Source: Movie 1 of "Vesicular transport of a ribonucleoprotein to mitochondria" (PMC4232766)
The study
The authors follow how an RNA-protein complex (RNP), made of an RNA and a multisubunit RNA import carrier from the parasite Leishmania tropica, is taken up and moved inside cultured human cells, and which trafficking factors it needs.

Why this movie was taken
To watch the RNP and caveolin 1 (Cav1) together in a live cell. A HepG2 (human hepatocarcinoma) cell expresses Cav1-GFP (green). It was given pcRNA1, a 4.1-kb RNA labelled with BODIPY-TR (red), bound to the 8-subunit carrier R8, at 4 °C, then kept 2.5 h at 37 °C with 10 µM nocodazole, which depolymerises microtubules. The drug was washed out and the cell left 30 min at 37 °C to let microtubules re-form before filming. One merged panel; yellow is red and green overlap. Confocal, single focal plane; the methods give 4–5 s between time points for time-lapse imaging. No clock is printed; total duration is not stated. Scale bar 10 µm.

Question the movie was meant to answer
After nocodazole removal, how do the Cav1 and RNA signals behave over time, and does their position relative to each other change?

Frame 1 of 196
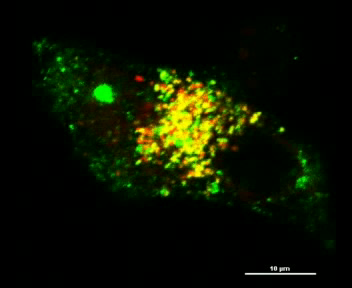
This HepG2 cell has taken up a foreign RNA-protein complex, pcRNA1 on the R8 carrier, and is sorting it through membranes that carry Cav1-GFP. Cav1 is a membrane-inserted scaffold protein that, with cavins, shapes caveolae at the plasma membrane; it also occurs on endosomes and the Golgi, and HepG2 cells make little of their own. In other cells, endocytic carriers can move short distances without microtubules, but long-range transport, usually toward the cell centre, relies on dynein and kinesin running on them. Nocodazole removed those tracks during uptake; 30 min after washout they have probably regrown, so the movie asks whether RNA and Cav1 now travel together or part.

At the start, most of the RNA is already inside and shares a crowded cluster of vesicles with Cav1, beside a signal-free oval that is probably the nucleus. Overlap is extensive but incomplete: RNA-rich and Cav1-rich puncta mingle at the cluster's edges, and one RNA spot lies apart. Toward the cell's ends, small puncta carry mostly Cav1, probably surface caveolae or peripheral vesicles without cargo. One large Cav1 body lacks visible RNA, possibly an overexpression aggregate. In such a dense cluster, confocal overlap cannot distinguish a shared vesicle from tightly packed neighbours.

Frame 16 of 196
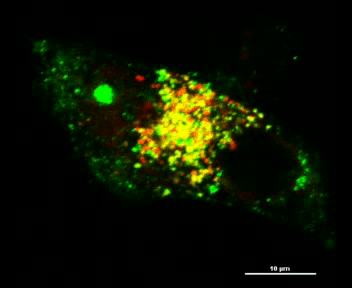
The cell moves one RNA carrier inward while rearranging others locally, with no net separation of RNA from Cav1. Along the nuclear margin, a small doubly labelled spot standing ahead of the cluster keeps its place once, then one with both labels at similar strength lies about 2 µm nearer the core. If this is one vesicle, it moved at about 0.4–0.5 µm/s, which suits dynein on a regrown microtubule; in HeLa cells, endosome movements longer than 1 µm become rare without microtubules [PMC3167862]. Nearby, scattered puncta give way to a line about 5 µm long mixing RNA-rich and Cav1-bearing vesicles. They may be gathering along a microtubule, or be squeezed into the thin cytoplasm between nucleus and cell edge; microtubules are not labelled. A bright doubly labelled body there is replaced by several smaller puncta, through vesicles moving apart, fission or a change of focus. An RNA-rich spot strengthens at the nuclear border, by arrival or a shift into the focal plane.

The core keeps its overlap, while the isolated RNA spot and the large Cav1 body barely move, so transport is selective rather than whole-cell drift. Each image is held for several frames, so the stillness between changes is not biological pausing.

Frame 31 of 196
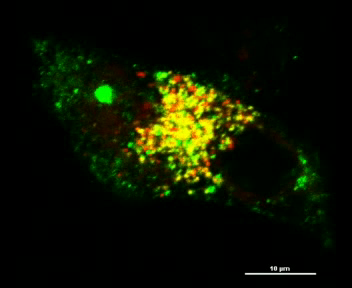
The cell keeps reshuffling small vesicles around a persistent core where RNA and Cav1 overlap, still without net separation. The file beside the nucleus loosens into a scattered, mixed group, so the earlier suggestion of stable alignment along one microtubule is weakened. The doubly labelled carrier on the nuclear margin holds its place but dims, then only a faint spot lies about 1 µm nearer the core, as a vesicle slowing and leaving focus would. At the cluster's lower edge, a bright doubly labelled clump gives way to a string of small puncta with differing RNA and Cav1 content, through vesicles spreading, fission or a focal change.

The outlying RNA spot is no longer still: an RNA spot lies about 2 µm closer to the cluster, then one reappears near the original position. If this is one vesicle, such back-and-forth travel would suit opposing dynein and kinesin on regrown tracks, though exchange between similar vesicles is possible. More RNA-rich puncta also appear at the cluster's upper end. By contrast, the RNA-rich spot at the nuclear border stays beside Cav1-bearing neighbours, suggesting slower, perhaps tethered, membranes there.

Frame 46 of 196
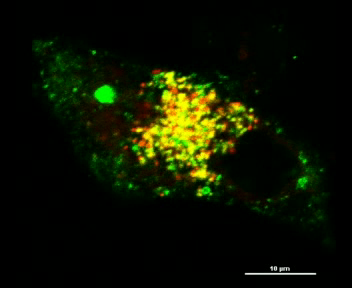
The cell keeps regrouping vesicles locally, and Cav1 and RNA still do not separate. The outlying RNA spot first lies less than 1 µm farther from the cluster, then an RNA spot appears about 3 µm away, against the Cav1-bearing upper end. If this is one vesicle, repeating its earlier excursion, the case for motor-driven shuttling strengthens: one such step in 4–5 s would mean 0.6–0.8 µm/s, within the range of microtubule motors. RNA-rich puncta already lay about 1 µm from that arrival point, however, so one of them may have shifted while the outlying carrier left the focal plane. A second RNA spot nearby moves under 1 µm, so vesicles behave individually.

At the lower edge, the string of puncta compacts again into a bright doubly labelled clump, so the earlier dispersal was probably reversible clustering or focal change rather than lasting fission. Below it, a Cav1-rich body now shows a ring about 1 µm across. Cav1 probably coats the membrane of an enlarged endosome, with no obvious RNA in its lumen and a doubly labelled spot alongside. The RNA-rich spot at the nuclear border dims, perhaps leaving focus.

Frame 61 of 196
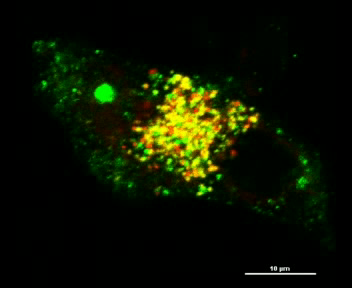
The cell still rearranges its RNA carriers mainly by short, local moves, and RNA and Cav1 show no clear net separation across the cluster. Only about two new time points seem to fall in this interval, roughly 10 s. The RNA spot that had reached the upper end now shifts only about 0.5 µm, as a vesicle would if its motors paused or it became tethered. The neighbouring RNA spot becomes more doubly labelled, through close contact with a Cav1 vesicle, fusion or a focal change.

Beside the nucleus, the dimmed RNA signal returns as a distinct RNA-rich spot with little Cav1, with a fainter one nearby. This supports the earlier focus explanation and makes it a candidate for RNA parting from Cav1, but gives no evidence of nuclear entry. The Cav1 ring gives way to several small puncta, some doubly labelled. It was either an endosome that has since reshaped or tilted, or simply vesicles briefly grouped. The lower clump loosens again, consistent with reversible clustering.

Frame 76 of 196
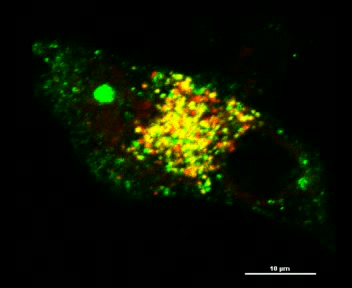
The cell is still shuffling its RNA carriers over short distances, and RNA and Cav1 stay largely together across the cluster. Only two new time points appear to fall here, roughly 10 s. Beside the nucleus, the RNA-rich spot proposed as a candidate for parting from Cav1 first stays apart, then lies less than 1 µm away, against a row of RNA-rich and doubly labelled vesicles at the cluster's edge. That weakens the case for lasting separation. The move is short enough for a brief motor-driven step, but also for a tethered vesicle's wandering or neighbours closing in.

In the upper part of the core, a small RNA-rich patch strengthens over both time points beside Cav1-rich puncta. RNA may be locally concentrated in Cav1-poor membranes, though vesicles entering the focal plane would look the same. The upper outlying RNA spot now abuts a Cav1 vesicle, probably docked or simply adjacent, while its neighbour barely moves, so mobility still differs between vesicles.

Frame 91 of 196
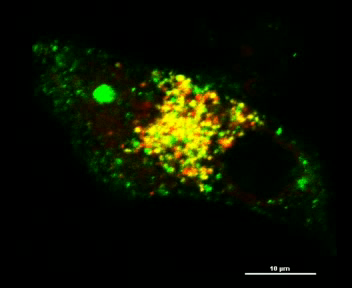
The cell continues to regroup its RNA carriers with Cav1 membranes and shows no net separation; only about two new time points fall here. Beside the nucleus, the RNA-rich spot first stays next to a mixed neighbour, then the two form one compact clump with more visible Cav1. This further weakens its candidacy for parting from Cav1. The vesicles have probably docked, though fusion or overlap in the optical section would look alike. In the upper core, the RNA-rich patch shrinks by about half into an arc with a doubly labelled outer end, so its RNA enrichment was partly lost.

The upper outlying RNA spot stays against its Cav1 neighbour and dims there over both time points, while Cav1 at that place remains strong. Its RNA may be merging with or passing behind a Cav1 membrane, or leaving focus. Separately, a small doubly labelled punctum beyond the cluster's upper end almost fades at the first time point, and at the second a brighter one lies about 2.3 µm farther from the core, toward the cell's far end. It could be the same carrier moving outward, perhaps by kinesin, though a vesicle entering focus is still plausible. The adjacent RNA spot barely moves.

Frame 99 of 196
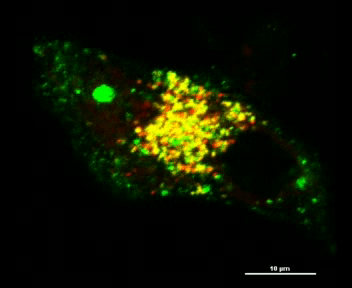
The cell keeps RNA and Cav1 together across the cluster while individual carriers still move; two new time points fall here. Toward the cell's far end, the doubly labelled spot lies about 2 µm farther out at the first time point, almost in line with its previous step, then barely shifts at the second. Two consecutive steps of 2.1–2.3 µm in one direction, at roughly 0.4–0.6 µm/s, followed by a pause, fit motor-driven outward travel, probably by kinesin. They make it more likely that the earlier spot was a moving carrier, still bearing both labels, rather than a vesicle entering focus.

Beside the nucleus, the compact clump persists once, then opens into a row of RNA-rich and doubly labelled puncta about 3 µm long. That favours reversible docking over fusion. Below the core, a Cav1-bearing ring reappears with a doubly labelled neighbour, then becomes a spot and small puncta. Its recurrence near the same place modestly favours an endosome tilting or reshaping, though regrouped vesicles remain possible.

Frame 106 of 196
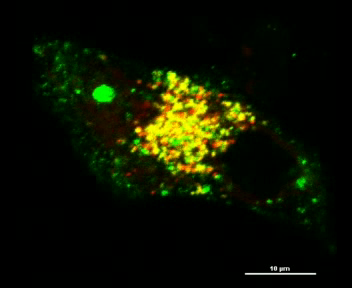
The cell shows no new vesicle behaviour here: every punctum, including the freely moving RNA carriers, keeps the same place and label content. This is almost certainly one recorded time point held across the interval, since even the smallest Cav1 vesicles, which should jitter over several seconds, do not shift. The stillness therefore says nothing about motors pausing or vesicles being tethered, and the pause suggested for the outward-moving doubly labelled carrier gains no support from it.

At this moment, RNA and Cav1 still overlap through most of the perinuclear cluster, with RNA-rich and Cav1-rich puncta mixed along its edges. The row of RNA-rich and doubly labelled vesicles beside the nucleus also remains, but its stability cannot be judged until the next time point. Net separation of RNA from Cav1 is still not evident.

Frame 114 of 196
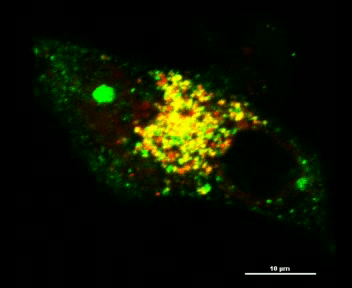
The cell resumes its local reshuffling, and its RNA carriers stay mixed with Cav1 membranes without net separation; only two new time points fall here. At the cluster's upper end, a small RNA spot is at the margin at the first, and by the second a larger RNA-rich patch lies about 1.5 µm away, against Cav1-bearing vesicles. That distance would suit a short motor-driven step, but the patch outsizes the spot, so several carriers have probably gathered there or come into focus.

Beside the nucleus, the row of RNA-rich and doubly labelled vesicles tightens again into an RNA-rich clump, further evidence of reversible clustering. At the lower edge, the string loses its continuity, leaving an RNA-rich stretch apart from doubly labelled puncta. Neither change spreads across the core. A doubly labelled spot toward the far end stays within about 0.5 µm; if it is the earlier outward carrier, this now supports a genuine pause.

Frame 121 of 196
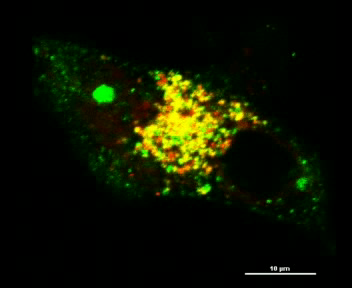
The cell gives no new information on trafficking here: the RNA carriers and Cav1 membranes keep the same positions and the same label content throughout. As in the earlier still interval, this is almost certainly one recorded time point held on, because even the small peripheral Cav1 vesicles, which would be expected to jitter within seconds, do not shift. The stillness is therefore not evidence of tethering or paused motors.

The arrangement just reached therefore remains untested. The RNA-rich patch still abuts Cav1-bearing vesicles at the cluster's upper end, the clump beside the nucleus is still compact, and the RNA-rich stretch still lies at the lower edge. Whether any of these lasts, or disperses as earlier groupings did, needs the next time point. The pause suggested for the outward doubly labelled carrier gains no further support, and RNA and Cav1 still overlap across most of the core.

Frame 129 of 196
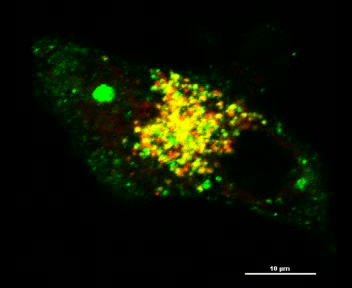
The cell rearranges part of its vesicle cluster while RNA and Cav1 remain broadly together; two new time points fall here. At the first, the core stays dense and the RNA-rich clump beside the nucleus stays compact. By the second, the core's upper and nuclear sides resolve into more separate RNA-rich, Cav1-rich and doubly labelled puncta, and the clump opens slightly. The area these vesicles cover hardly changes, so they are redistributing within the cluster rather than dispersing from it, though a small focal shift could sharpen them too. This is not separation of RNA from Cav1.

Below the core, a mixed body gives way to a Cav1-rich spot and a smaller doubly labelled one. RNA lay on only one side of that body beforehand, so two neighbouring vesicles parting is likelier than fission. The upper RNA-rich patch breaks into smaller puncta, so that gathering was temporary, whereas the lower-edge RNA-rich group persists. The doubly labelled carrier toward the far end barely shifts at either time point, strengthening the case for a genuine pause or tethering.

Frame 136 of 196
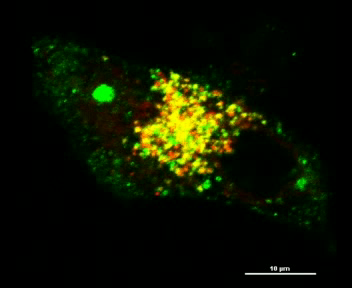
The cell gives no new evidence of trafficking here: RNA carriers and Cav1 membranes keep the same positions and label content, down to the smallest peripheral Cav1 puncta. As in the earlier still intervals, this is almost certainly one recorded time point held on, so it says nothing about tethering or paused motors. The more separate puncta on the core's upper and nuclear sides cannot yet be assigned to vesicle movement or to a focal shift, and the pause of the doubly labelled carrier toward the far end gains no further support.

The held moment does show two Cav1-rich bodies below the core with no obvious RNA: a larger one, and a smaller spot about 0.7 µm across. The smaller spot is only slightly dimmer at its centre, too little at this size to show a lumen. Both modestly support Cav1-rich, RNA-poor compartments there, whether endosomes or aggregates. Elsewhere, RNA and Cav1 still overlap across most of the core, without clear net separation.

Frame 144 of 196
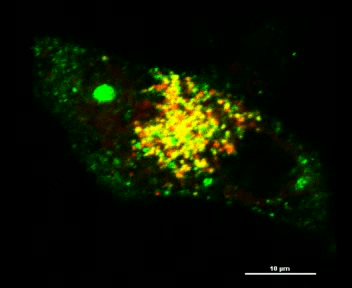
The cell sends a thin process out of the upper part of its vesicle cluster while RNA and Cav1 stay mixed elsewhere; two new time points fall here. At the first, an RNA-rich patch sits against that margin. By the second it has become an RNA-rich streak with a narrower, doubly labelled tip, about 3.5 µm long and pointing away from the core. A motor may be pulling a membrane tubule along a regrown microtubule, though a short file of vesicles, or one moving quickly during the scan, would look similar.

The core's upper and nuclear sides stay about as open as before, neither filling in nor clearly dispersing, and give no evidence of lasting separation. The RNA-rich clump beside the nucleus persists throughout. Below the core, the smaller Cav1-rich spot remains at the first time point and is gone at the second, as a vesicle leaving the focal plane or joining a neighbour would be, while the larger Cav1 body stays without visible RNA. The doubly labelled carrier toward the far end still barely shifts, which now strengthens the case for tethering.

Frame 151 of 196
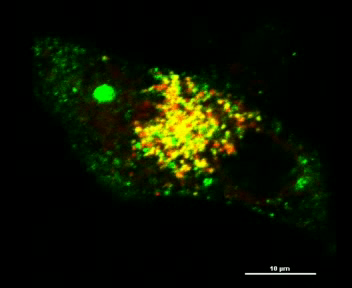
The cell gives no new evidence of trafficking here: its RNA carriers and Cav1 membranes keep the same positions and label content, down to the small peripheral Cav1 vesicles. As in the earlier still intervals, this is almost certainly one recorded time point held on, so it shows neither paused motors nor tethering.

The RNA-rich process with its doubly labelled tip therefore has not been shown to last. A membrane tubule, a short file of vesicles and one carrier caught moving during the scan all remain possible; the next time point may help by showing whether it extends, retracts or breaks into puncta. The RNA-rich clump beside the nucleus and the doubly labelled carrier toward the far end are likewise untested, and tethering of that carrier gains no further support. RNA and Cav1 still overlap through most of the core, without clear net separation.

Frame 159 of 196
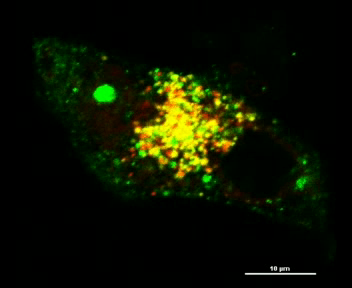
The cell breaks up the RNA-rich process at the top of its cluster, while RNA and Cav1 stay mixed; two new time points fall here. At the first, the streak is replaced by two RNA-rich spots about 2 µm apart. The outer one lies about 1 µm inside the former tip and stays there at the second. This makes a long-lived tubule unlikely. A short file of vesicles coming apart fits best, though a tubule could have split or partly retracted.

Beside the nucleus, the RNA-rich clump stays compact once, then becomes a short row with doubly labelled puncta along its nuclear side, again consistent with reversible docking. At the lower edge, a doubly labelled clump separates into puncta and then regroups. The core's nuclear side covers slightly less area by the second time point, but stays within the range seen since the start, so this is ordinary regrouping rather than dispersal. The doubly labelled carrier toward the far end still barely moves, as tethering would predict.

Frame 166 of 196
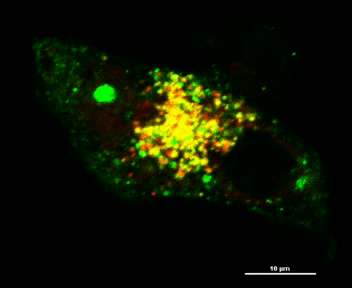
The cell gives no new evidence of trafficking here: its RNA carriers and Cav1 membranes keep the same positions and label content, down to the small peripheral Cav1 vesicles. As in the earlier still intervals, this is almost certainly one recorded time point held on, so the slight thinning of the core's nuclear side and the tethering suggested for the doubly labelled carrier toward the far end both remain untested.

The held moment does show a few small RNA-rich spots with little Cav1 between the core and the cell's lower margin. One lies close to the plasma membrane beside a Cav1 punctum, and an RNA-rich spot has been recorded within about 0.5 µm of that place for most of the past minute. It is probably a real, slow or anchored RNA carrier outside Cav1-rich membranes, and an exception to the mixing seen in the core. Whether it parted from Cav1 earlier, never shared a vesicle with it, or carries too little to detect is unknown. RNA and Cav1 still overlap through most of the core, without clear net separation.

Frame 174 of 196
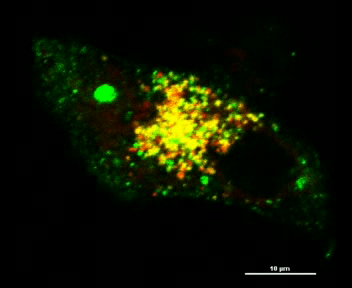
The cell keeps regrouping RNA carriers with Cav1 membranes and shows no clear net separation; two new time points fall here. Along the upper side of the nucleus, a few doubly labelled puncta become a short row reaching about 1 µm farther from the core, as vesicles might when pulled outward along a microtubule or spread through thin cytoplasm. Both labels travel together there. In the upper arm, a curved RNA-rich file with a doubly labelled end forms at the first time point and breaks into puncta by the second, so it too was a temporary grouping.

At the core's lower tip, by contrast, a mixed clump becomes RNA-rich and stays so at both time points, perhaps because a Cav1 vesicle moved away or left focus. The RNA spot near the plasma membrane also persists with its Cav1 neighbour, suggesting a real, slow-moving carrier. The doubly labelled carrier toward the far end barely shifts, as tethering would predict.

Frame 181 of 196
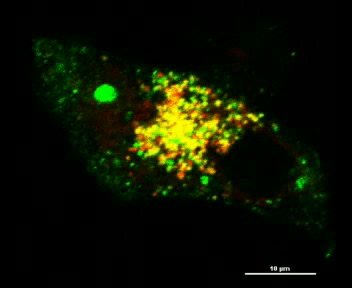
The cell gives no new evidence of trafficking here: its RNA carriers and Cav1 membranes keep the same positions and label content, down to the small peripheral Cav1 vesicles. As in the earlier still intervals, this is almost certainly one recorded time point held on. The short doubly labelled row along the upper side of the nucleus and the RNA-rich lower tip of the core therefore remain untested, and the tethering suggested for the carrier toward the far end gains no support.

The held moment does show a faint, diffuse RNA-channel signal in the cytoplasm between the core and the large Cav1 body, and thinly around the nucleus, while the nuclear interior stays dark. It could be RNA outside Cav1 membranes, carriers out of focus, freed dye or autofluorescence, so it does not demonstrate release from vesicles. The bright RNA still overlaps Cav1 through most of the core, without clear net separation.

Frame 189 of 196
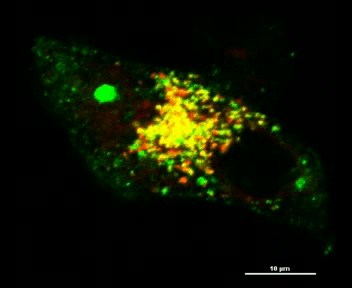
The cell sets one of its apparently tethered carriers moving again and leaves an RNA-rich spot standing apart from the core; two new time points fall here. The doubly labelled carrier toward the far end moves about 0.5 µm toward the core at the first, and at the second a similar, slightly dimmer spot lies about 1.5 µm farther in, close to where its earlier outward run was first seen. If it is the same vesicle, its speed of 0.3–0.4 µm/s and its return along nearly the same path suggest dynein-driven travel on the same regrown microtubule, still with both labels. The earlier tethering was then at most temporary.

At the core's lower tip, the RNA-rich spot stands clear of its neighbours at the first time point and remains isolated, with little Cav1, at the second. Its total shift is under 1 µm, so this is local parting, and whether its RNA ever shared a membrane with Cav1 is unknown. The core's nuclear side breaks into more distinct puncta without losing area, and the row along the upper nuclear margin opens, but blurring of peripheral Cav1 makes a focal contribution possible. RNA and Cav1 otherwise stay mixed.

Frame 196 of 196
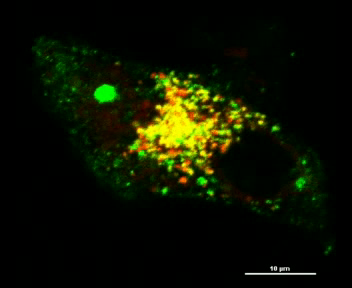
The cell gives no new evidence of trafficking in this last interval: RNA carriers and Cav1 membranes keep the same positions and label content, down to the small peripheral Cav1 vesicles. As before, this is almost certainly one recorded time point held on. The inward move of the doubly labelled carrier and the isolation of the RNA-rich spot below the core therefore go no further, and the movie ends with both unresolved.

Taken together, the film shows the cell mostly regrouping its carriers locally and reversibly, with a few possible runs of 1.5–3 µm between time points, at about 0.3–0.8 µm/s, that suit motors on regrown microtubules. RNA and Cav1 still share the core, their overall correlation has not fallen in any lasting way, and RNA-rich spots part from it only locally. The filming probably spans only about two minutes, so slower sorting could be missed; without labelled microtubules or a drug-treated comparison, the movie alone cannot show that these movements depend on them.

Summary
This HepG2 cell has internalised pcRNA1 on the R8 carrier and holds most of it in crowded perinuclear vesicles that share space with Cav1-GFP. The movie holds 27 distinct time points, so at 4–5 s each it covers about two minutes (0.6 s per frame, estimated).

The cell regroups these vesicles locally and reversibly: clumps at the lower edge and beside the nucleus tighten and loosen repeatedly. A few carriers may move farther. A doubly labelled spot on the nuclear margin moves about 2 µm toward the core (frames 2–9, about 5–10 s). An outlying RNA spot appears to shuttle near the cluster (frames 16–46, about 10–30 s). Another doubly labelled spot moves outward in two aligned steps totalling about 4.4 µm (frames 69–92, about 45–55 s), stays within about 0.3 µm until frame 181, then returns about 2 µm along nearly the same path by frame 189 (about 115 s). Speeds of 0.3–0.8 µm/s suit dynein or kinesin on regrown microtubules, if these are the same vesicles; in HeLa cells, endosome movements over 1 µm become rare without microtubules [PMC3167862]. An RNA-rich streak near frame 144 breaks into spots by frame 159. The core persists; its upper side thins modestly late on, while its nuclear side is no emptier than at the start.

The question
The movie answers partly. After washout, both signals stay mobile in small vesicles, and their relative positions change locally: RNA-rich, Cav1-rich and doubly labelled puncta repeatedly mix and part at the cluster's edges. I found no net separation: the correlation between RNA and Cav1 in the cluster stays at 0.65–0.72 throughout, whereas displacing one label by just 1 µm would lower it to about 0.2. The best candidate for local parting is the RNA-rich spot below the core, where Cav1 falls by about a third while RNA holds steady (frames 159–167) and which then stands alone (frames 182–196). A second RNA-rich, Cav1-poor spot stays beside the plasma membrane for about a minute (frames 69–174). The earlier candidate beside the nucleus regrouped with Cav1 (frames 61–91). Two minutes in one focal plane could miss slow sorting, overlap does not prove a shared membrane, and without labelled microtubules or a drug-maintained control, microtubule dependence is untested.

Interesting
The doubly labelled carrier's run, long pause and return suggest that RNA and Cav1 can share one vesicle that switches motors or tethers. Confidence is moderate, because sampling is sparse. Faster imaging with labelled microtubules, then dynein or kinesin-1 inhibition, would test it.

A dim, RNA-rich, Cav1-poor patch between the core and the large Cav1 body lasts from frame 1 to 196 at nearly constant strength, with fainter RNA-channel signal around the dark nuclear interior. It could be RNA already beyond Cav1 vesicles, perhaps at mitochondria, where this carrier is reported to deliver RNA. Confidence is low: out-of-focus vesicles, freed dye or autofluorescence are possible. Mitochondrial and endosomal markers, z-stacks, RNA FISH and dye-only or unlabelled controls would help.

The large Cav1 body stays nearly still without visible RNA. Below the core, a smaller Cav1-rich body persists, shows a ring at frames 39–46 and again at 92–98, and carries little RNA late on. Overexpressed Cav1-GFP can misfold and collect in perinuclear aggresomes in other cells [PMC5144149], so the large body, and even part of the core, may reflect overexpression; the ringed body may be an endosome. Confidence is low to moderate. FRAP, endogenously tagged Cav1, ubiquitin and vimentin staining, and Rab5, Rab7 and lipid-droplet markers could distinguish these.

